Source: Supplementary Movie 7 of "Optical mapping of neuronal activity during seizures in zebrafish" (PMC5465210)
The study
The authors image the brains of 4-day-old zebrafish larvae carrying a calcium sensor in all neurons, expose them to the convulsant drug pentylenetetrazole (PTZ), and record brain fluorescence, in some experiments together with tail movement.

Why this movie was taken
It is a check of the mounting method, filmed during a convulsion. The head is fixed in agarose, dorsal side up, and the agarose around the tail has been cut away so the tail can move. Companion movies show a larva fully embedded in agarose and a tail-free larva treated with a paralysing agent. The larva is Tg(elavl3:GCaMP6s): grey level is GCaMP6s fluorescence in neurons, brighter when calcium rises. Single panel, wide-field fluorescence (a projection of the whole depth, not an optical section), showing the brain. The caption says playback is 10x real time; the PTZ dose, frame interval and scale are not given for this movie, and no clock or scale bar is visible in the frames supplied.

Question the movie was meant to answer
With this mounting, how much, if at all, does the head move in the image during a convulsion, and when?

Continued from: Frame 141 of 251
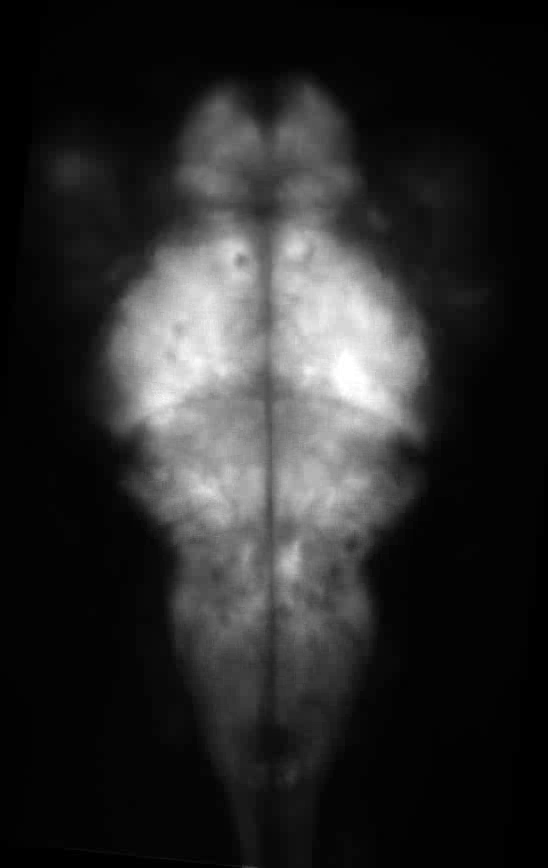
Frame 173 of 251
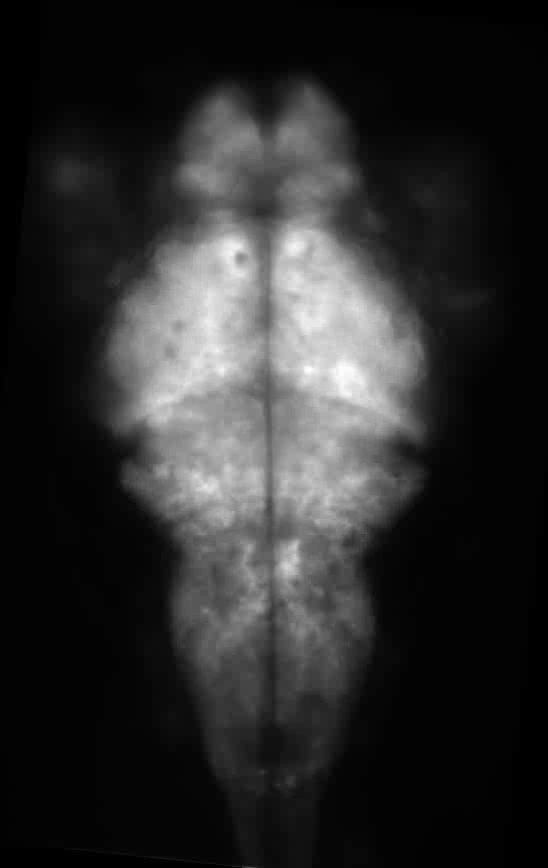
The second discharge crests and begins to fade, again in sequence. The tecta peak near frame 148 and stay close to that until about frame 160, the hindbrain peaks around 154-157, and the telencephalon near 165, nearly 30% above its level before this discharge. The hindbrain again reaches well over three times rest, so the motor regions are recruited as strongly as the tectum. Tectal signal stays above 90% of its peak gain for about 26 frames, against about 32 the first time, and the peak comes about 21 frames after onset rather than 26. A network only partly recovered, with depleted transmitter or lingering potassium currents, might sustain firing for less time, but two events and clipping make that tentative. By frame 173 the favoured patch is just back within the display range.

The head is jerked through the plateau and settles afterwards. The caudal hindbrain cluster steps back and forth at frames 142-144, reaching about 1.3% of the brain's length headward of rest, eases, then jumps again by about half a percent at frame 158. After about frame 170 only a slow drift remains, about 0.4% from rest. The tectal and habenular landmarks ease back smoothly. Twitches that start with the discharge and end as the plateau gives way point to motor output driven by the seizure.

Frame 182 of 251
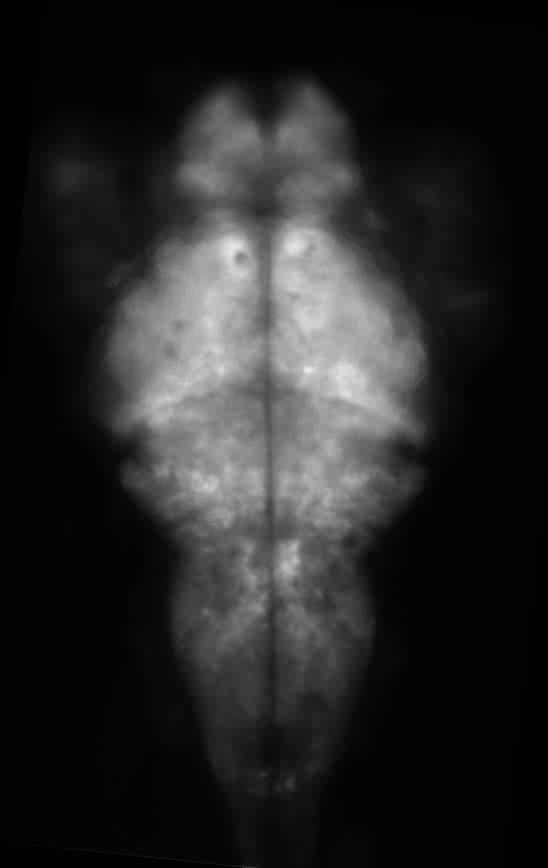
The second discharge keeps winding down. Tectal, cerebellar and hindbrain neurons on both sides lose calcium at every step with no rebound, and each loses a similar share of its signal. The favoured caudolateral patch, which left saturation around frame 172, fades with the rest. It keeps a lead of about 17% over its counterpart, larger than at the same stage of the first recovery and close to its resting lead, so little of it needs a special cause.

The patch left saturation about 11 frames after the tectal crest ended, against about 14 the first time, so the two declines began similarly. That would fit calcium clearance together with gradually tapering firing, though two events, with clipping at both peaks, cannot establish it. The telencephalon dims only slightly, still carrying its late gain.

The caudal hindbrain cluster glides back from about 0.4% of the brain's length headward of rest and regains its starting place by about frame 181. The movement again proves reversible, with no jerks once the discharge is over, and the midline, habenulae and tectal gaps settle with it.

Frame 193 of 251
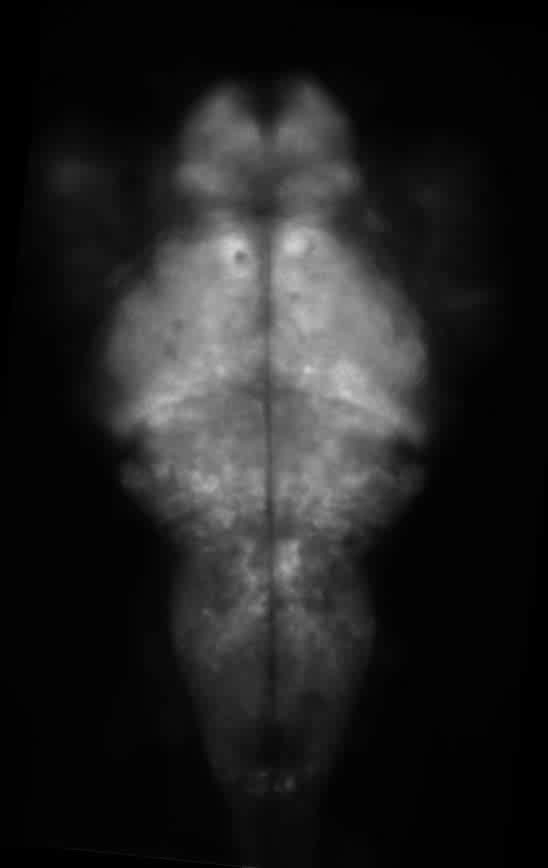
The brain is recovering from its second discharge along the same smooth course as the first. Neurons in the tecta, cerebellar region and hindbrain lose calcium a little at each step, with no rebound, and all pass about half of their peak gain between frames 192 and 197. From the end of the tectal plateau this took about 25 frames, almost exactly as long as after the first discharge. Such a repeatable decline fits a process set by calcium clearance and tapering firing more than one shaped by how each seizure began. The favoured caudolateral patch falls too and is now only modestly brighter than the tissue around it.

The telencephalon also dims, from a late peak of its own, probably as its neurons clear the calcium they gained. The habenular spots stand out again as the tectal glow recedes, consistent with a largely steady signal there.

The midline, tectal dark gaps, and rostral and caudal hindbrain clusters stay in register, so there is no visible head movement.

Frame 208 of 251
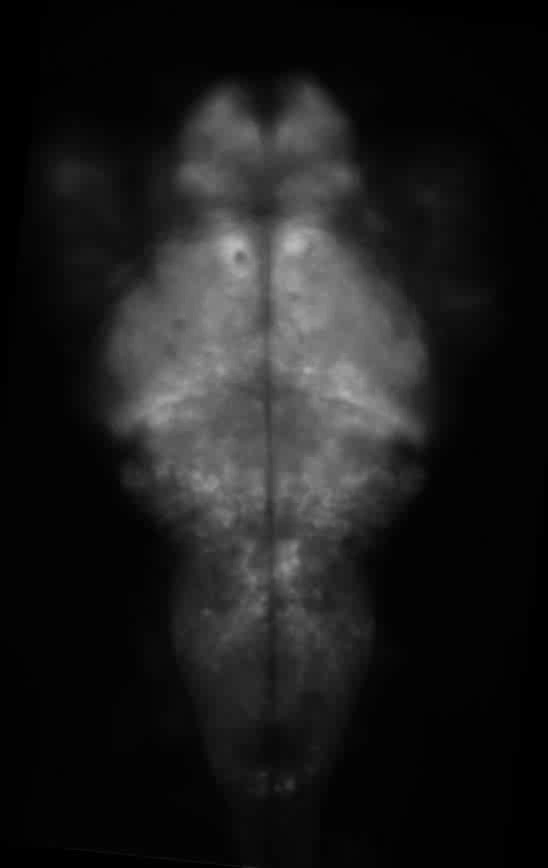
The brain is still recovering, and nothing suggests that a third discharge has started. Tectal, cerebellar and hindbrain neurons on both sides lose a little calcium at each step, reaching about 1.6-1.9 times rest, so any remaining firing is too sparse to offset clearance. The favoured caudolateral patch has faded into a local bright spot, about 15% ahead of the other side, which is less than its lead at rest. Matched by how far they have recovered, this frame corresponds to roughly frame 97 of the first recovery, so the two declines still run in parallel. The network then took some 30 frames more to reignite. With PTZ presumably still blocking inhibition, continued quiet probably reflects refractoriness, though one earlier interval cannot set a rhythm.

The telencephalon and habenular area fade as well, as neurons there lose the calcium gained late in the discharge or as less scattered tectal light reaches them.

The midline, tectal dark gaps, and rostral and caudal hindbrain clusters stay in register: there is no visible head movement.

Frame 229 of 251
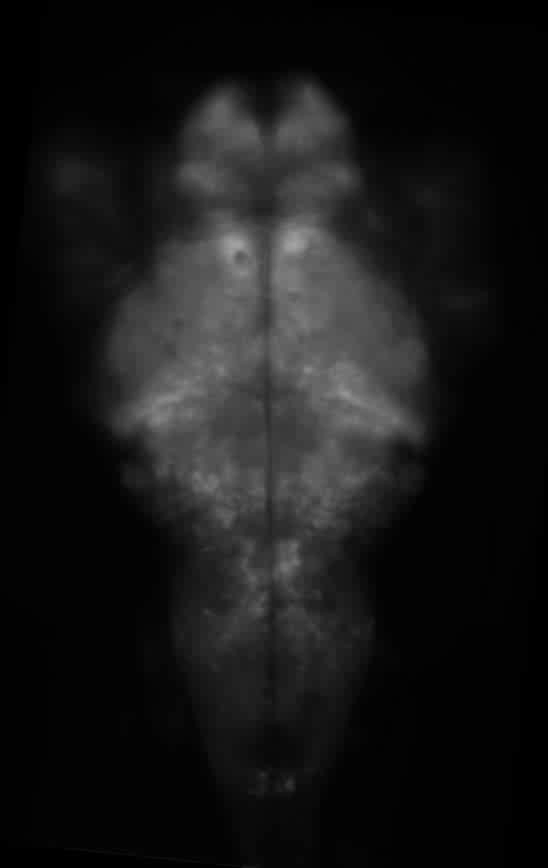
The brain has returned to about the quiet state that preceded the second discharge: tectal signal is about 1.3 times rest, the level from which that discharge took off, and the cerebellar region and hindbrain are close to theirs. Neurons lose calcium gradually at every step, with no upturn, so clearance still outpaces any remaining firing. The favoured caudolateral patch now outshines its counterpart by about a tenth, less than at rest, so nothing marks it out as active. The bands along the tectal-cerebellar border stay brighter than the tectum around them, which again favours dense sensor-expressing cells there over leftover activity.

The first quiet interval broke about 80 frames after its plateau ended, and this one has lasted roughly 68, so the absence of reignition does not yet show that the network has become less excitable. The telencephalon has fallen back to its earlier between-seizure level too, so bleaching need not be invoked.

The midline, habenulae, tectal dark gaps and caudal cluster stay in register, so there is no visible head movement.

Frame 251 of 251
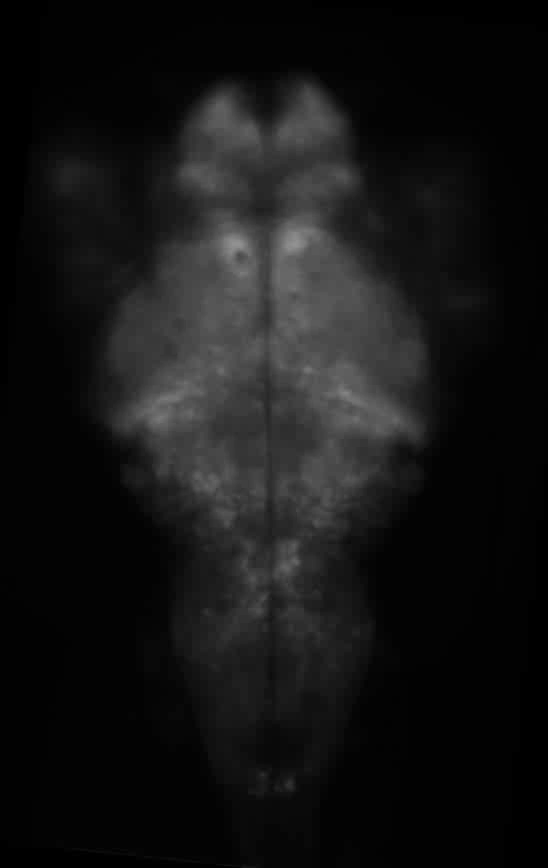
The brain ends the movie still settling, with no third discharge. The tecta, cerebellar region and hindbrain lose a little more GCaMP6s signal with no upturn and finish about 10-20% above their level in frame 1, lower than when the second discharge began. The bands along the tectal-cerebellar border remain the brightest part of the midbrain, as they were at the start. About 90 frames have passed since the second plateau ended, slightly longer than the 80 or so that preceded reignition. The network may be taking longer to recover, perhaps through accumulated fatigue, but one earlier interval cannot establish a trend. No region has fallen below its starting level except perhaps the faint cord, so bleaching was minor.

The midline, habenulae, tectal dark gaps and caudal cluster lie where they began. Across the movie the head moved only while a discharge was rising or at its plateau. The caudal hindbrain then shifted and jerked toward the head by about 1-1.5% of the brain's length, the midbrain slid the other way by about half as much, and both returned. There was no clear sideways swing. Movement in depth, and what the unseen tail was doing, remain unresolved.

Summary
PTZ blocks GABA-A receptors, so excitatory neurons recruit one another until they discharge together; GCaMP6s brightens as calcium enters and lags behind the spikes. This larva had two large discharges, with onsets at frames 7 and 127. Both swept tecta, cerebellar region and hindbrain almost at once, and the hindbrain was recruited as strongly as the tecta: each rose to well over three times rest, and the caudal hindbrain to almost three times. The tecta peaked first (about frames 33 and 148), then the hindbrain (37-47 and 154-157), and last the telencephalon (about 51 and 165), which gained at most 45%. In other larvae, too, PTZ affected the telencephalon and habenulae least [PMC9139036].

Tectal plateaus ended near frames 46 and 161, and the declines were nearly identical. Frame 251 is 10-20% above frame 1 in most regions, so bleaching was minor. Real times are unknown because the frame interval is not given.

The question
Answered for movement in the image plane: the head moves a little, during the discharges only. The caudal end of the hindbrain twitches headward at each onset, stays displaced by about 1% of the brain's length through rise and plateau, and jerks between about 0.4% and 1.6%, over frames 7-54 and 127-165. It then drifts back to its starting place by about frames 73 and 181. The tectum and habenular area shift tailward by up to about 0.7%, more smoothly, and there is no clear sideways swing or lasting slip. Opposite shifts at the two ends suggest slight tilting or bowing.

Brightening alone does not explain this. In the companion larva paralysed with curarine, regions of the brain stay within about half a pixel although fluorescence more than doubles. In the fully embedded larva the whole brain lurches together, by up to about 3% of its length in the hindbrain. Freeing the tail therefore reduces movement without abolishing it, and muscle contraction is the likely source. Wide-field imaging hides depth movement, and the tail is out of view.

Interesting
First, the jerks began with each calcium rise and stopped as the tectal plateau ended, while calcium stayed high for many frames more. Firing strong enough to drive muscle probably ends near the end of the plateau, and the long tail is mostly clearance. Confidence is moderate; simultaneous motor-nerve or tail recording would test it.

Second, one caudolateral tectal patch was brightest in both discharges, but it was already about a fifth brighter than its counterpart at rest and rose by the same factor in the first discharge. In the second it lifted about one frame earlier and gained faster. Most of its prominence is probably extra sensor-expressing tissue; an early-recruited site is possible but rests on one event. Fast light-sheet imaging across larvae would test this, since published directions of spread disagree: front to back [PMC6424556] or back to front [PMC9139036].

Third, the second discharge ignited before calcium regained its frame 1 level and held its plateau for less time, yet declined at the same pace. Incomplete recovery may shorten firing while clearance sets the decline. Confidence is low with two events and clipped peaks; longer unsaturated recordings with a field electrode would help.

